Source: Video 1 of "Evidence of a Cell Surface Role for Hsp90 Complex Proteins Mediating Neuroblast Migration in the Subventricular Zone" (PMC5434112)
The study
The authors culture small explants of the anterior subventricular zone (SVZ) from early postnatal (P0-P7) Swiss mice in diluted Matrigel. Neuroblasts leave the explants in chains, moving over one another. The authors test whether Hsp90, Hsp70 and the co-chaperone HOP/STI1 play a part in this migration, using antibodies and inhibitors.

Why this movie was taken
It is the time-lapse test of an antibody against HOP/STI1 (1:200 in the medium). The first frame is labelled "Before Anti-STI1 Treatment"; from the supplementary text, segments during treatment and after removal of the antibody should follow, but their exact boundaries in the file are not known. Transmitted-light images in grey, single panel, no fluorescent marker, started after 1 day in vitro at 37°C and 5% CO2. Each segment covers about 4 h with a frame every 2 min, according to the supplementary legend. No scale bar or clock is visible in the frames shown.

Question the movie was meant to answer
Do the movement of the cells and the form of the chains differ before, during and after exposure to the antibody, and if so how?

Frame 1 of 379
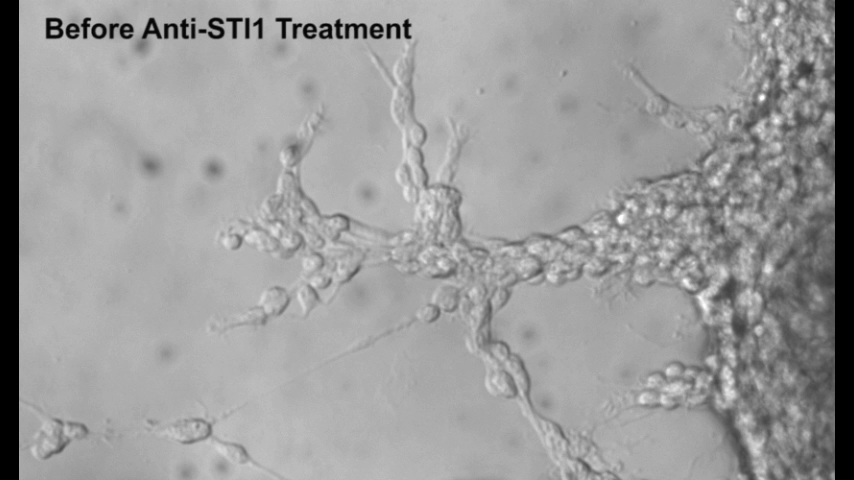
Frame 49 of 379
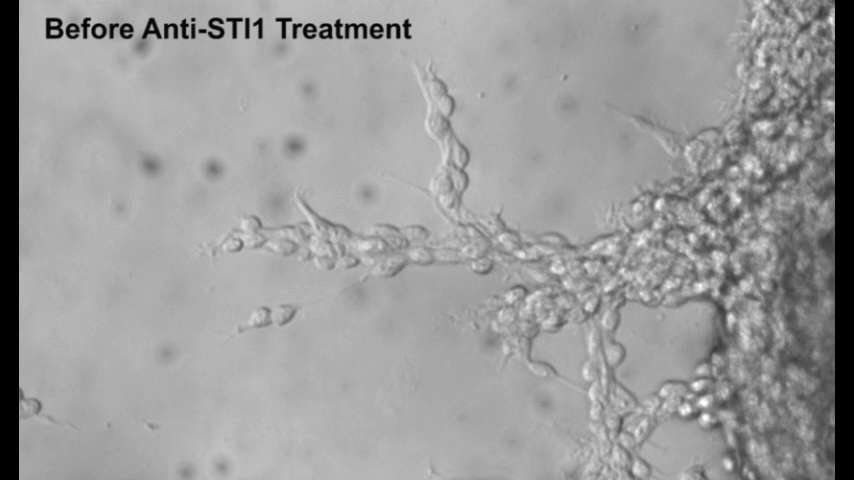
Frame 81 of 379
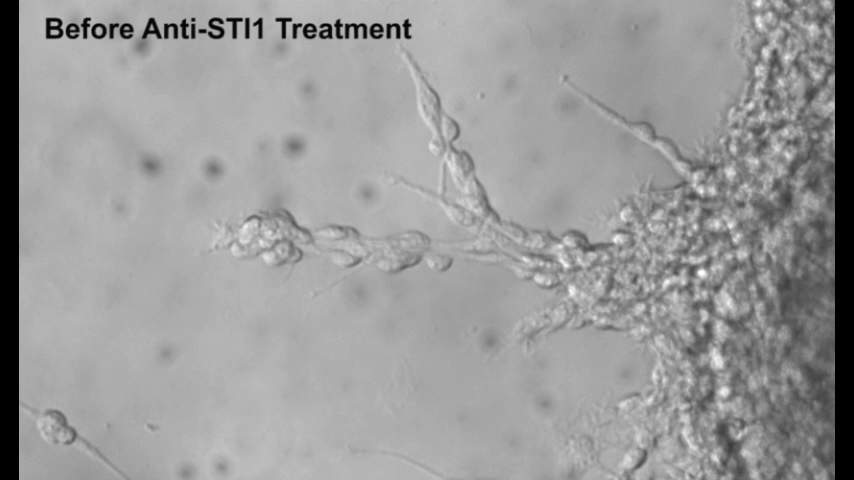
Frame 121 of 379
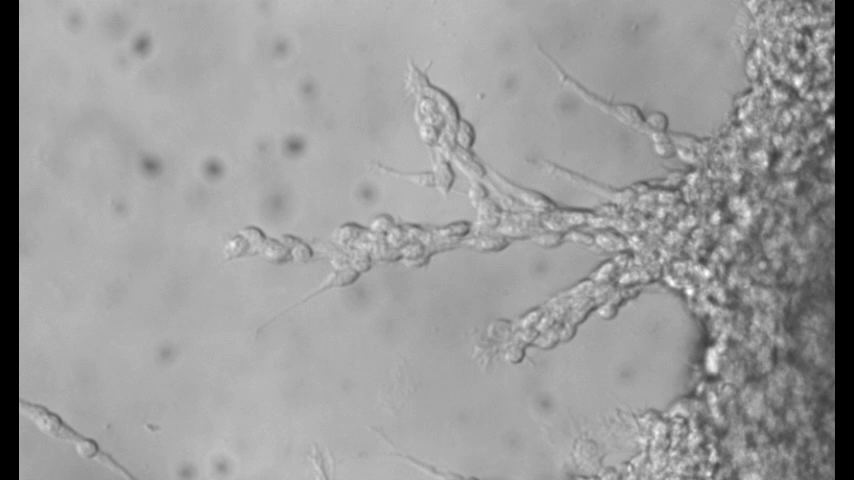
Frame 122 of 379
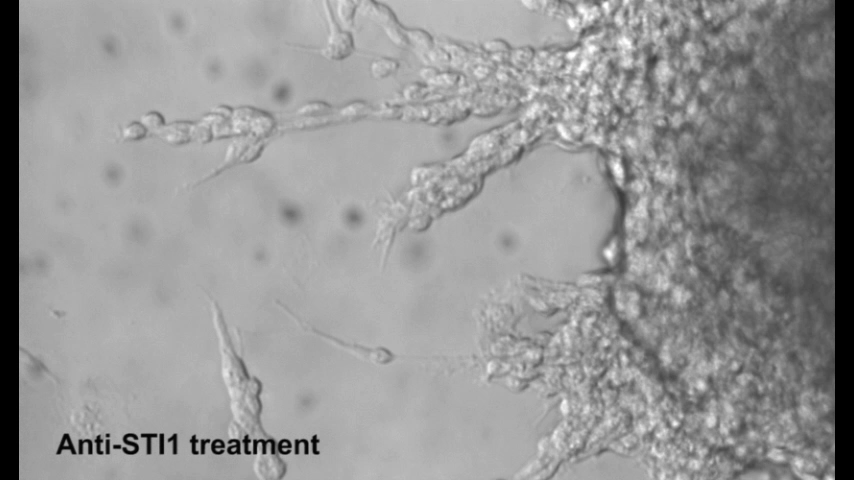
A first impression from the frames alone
Single-file return of outlying neuroblasts along one process. Frames show at least five cell bodies leaving the outlying group one after another and moving along the same process toward the explant, where they pile up; the track is then lost. Chain migration is usually described as net outward in such cultures. Inference: a tensed process can serve as a track for homeward transit, and the first cell's passage may recruit the next. The trigger is unknown; passive hauling by a contracting process is an alternative, as is recent handling before recording.

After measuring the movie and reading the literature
Outlying neuroblasts file homeward along one thread
Before any antibody was added, seven or eight young neurons from a distant group came back toward the brain explant one after another along a single thin thread; the first two probably crept back by themselves, and the last pair was probably yanked in as the thread gave way.

In the part of the movie recorded before antibody, a small group of neuroblasts lies far from the explant, joined to the main stream by one long thin thread. From about frame 7 its members come home along it, one at a time: by frames 7-8, 10-11, 20, 24-25 and 28, then a two-cell clump at 31-33. I tracked six inward units, seven or eight cell bodies by eye. They pile up at the stream by frame 38. Debris in the field does not move. The first reader's observation is sound; it is one episode.

Whether the cells crawl or are hauled is not tested directly: nothing marks polarity and nobody cut the thread. The first two units travel at 2.9 and 3.0 µm/min on a scale I derived from Figure 4, inside the range plotted for untreated cells. While they cross, both ends of the thread stay nearly fixed, so simple shortening of the thread cannot carry them. A growth-cone-like tuft runs ahead of the first, clear in one of six units. Against crawling, the gap between these two is nearly constant for about ten frames and their steps are weakly matched (r=0.44, p=0.04). My measurement that the thread ahead was still is weak, because fixed background was not removed.

Later units move at 4.2, 6.1, 6.8 and 6.3 µm/min, four of six above the published range. The fourth outpaces the third in six of six steps and in register with it (r=0.87), as a strand contracting toward the stream would give. From about frame 25 the fork is swept inward and its lower branch lets go; after frame 32 one body moves outward while the clump moves inward and the thread vanishes. I infer recoil for that last pair. Recruitment of each cell by the one before cannot be told from a queue.

A second chain in the same field returns three cells in series, and threads also serve outward steps. Sampled frames of three other movies show no clear repeat.

The paper says movement in chains is bidirectional, with net growth always outward, and shows nothing of this episode in Figures 3 and 4. Enteric neural crest cells turn back along neurites (PMC4101823), and leading-process tension is known to pull neuronal bodies (PMC7490296). I call this a new case of a known kind. The test is to cut the thread in mid-transit with labelled centrosomes.

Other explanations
(1) Passive hauling of all bodies by a shortening thread. For: A-B coupling and near-constant gap, C-D register and ordering. Against: both ends nearly fixed to f24 with bodies crossing; starts staggered. Local contraction ahead with stretch behind is not excluded. 0.2. 
(2) Active migration throughout, no recoil. Against: a 12 µm/min step and opposite motion of G and H as the thread goes. 0.15. 
(3) Recruitment of each cell by the last: departures are in order in one file, but a queue at one fork gives the same; cannot be tested here; 0.1, compatible with the others. 
(4) Handling or stage transfer as the trigger: a second outlying chain also comes in before antibody (f40-66), while chains in the pre-treatment parts of Videos 3 and 4 advance or hold; n=1 field, untested; 0.3 as a trigger, compatible with the best account. 
(5) Drift, splice or brightness artefact: excluded.

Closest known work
Nearest, PMC4101823 (opened in passages): enteric neural crest cells use neurites as substrates, "reverse direction and migrate back along a neurite", and move both ways in one chain. Left as new: a serial file of SVZ neuroblasts from an outlying group along one thread, speeding up by order of departure and ending with thread loss and opposite movement; one episode. 
PMC5434112 (source, opened in passages): bidirectional movement in chains; no return along a thread. 
PMC7490296 (review, opened in passages): saltatory steps and leading-process tension pulling the soma; single-cell mechanics, not a shared strand. 
PMC2780296 (opened in passages): about a third of motile SVZ cells exploratory, about 80 µm/h in slices. 
PMC4333314 (opened in passages): SVZ chains in 3D; no inward file in the passages read. 
PMC3367809 (abstract only): follow-the-leader model. Older SVZ-chain papers outside the open collection were not checked.

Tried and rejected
Drift, brightness and splice artefacts: none. Fixed-line kymograph mixed neighbouring bodies as the path tilts; replaced by a moving straightened path. Irregular frame timing as the cause of shared pauses: motion elsewhere does not follow A's steps, r=-0.14. Thread-translation test: kept only as weak evidence, since background texture was left in and no positive control was run; after f12 it fails (best r 0.44). Gap closing was first taken as evidence of independent crawling; dropped, since A-B closes mainly at the pile-up and C-D closing is also what a contracting strand predicts. Literature searches found no report of this episode type in SVZ cultures.

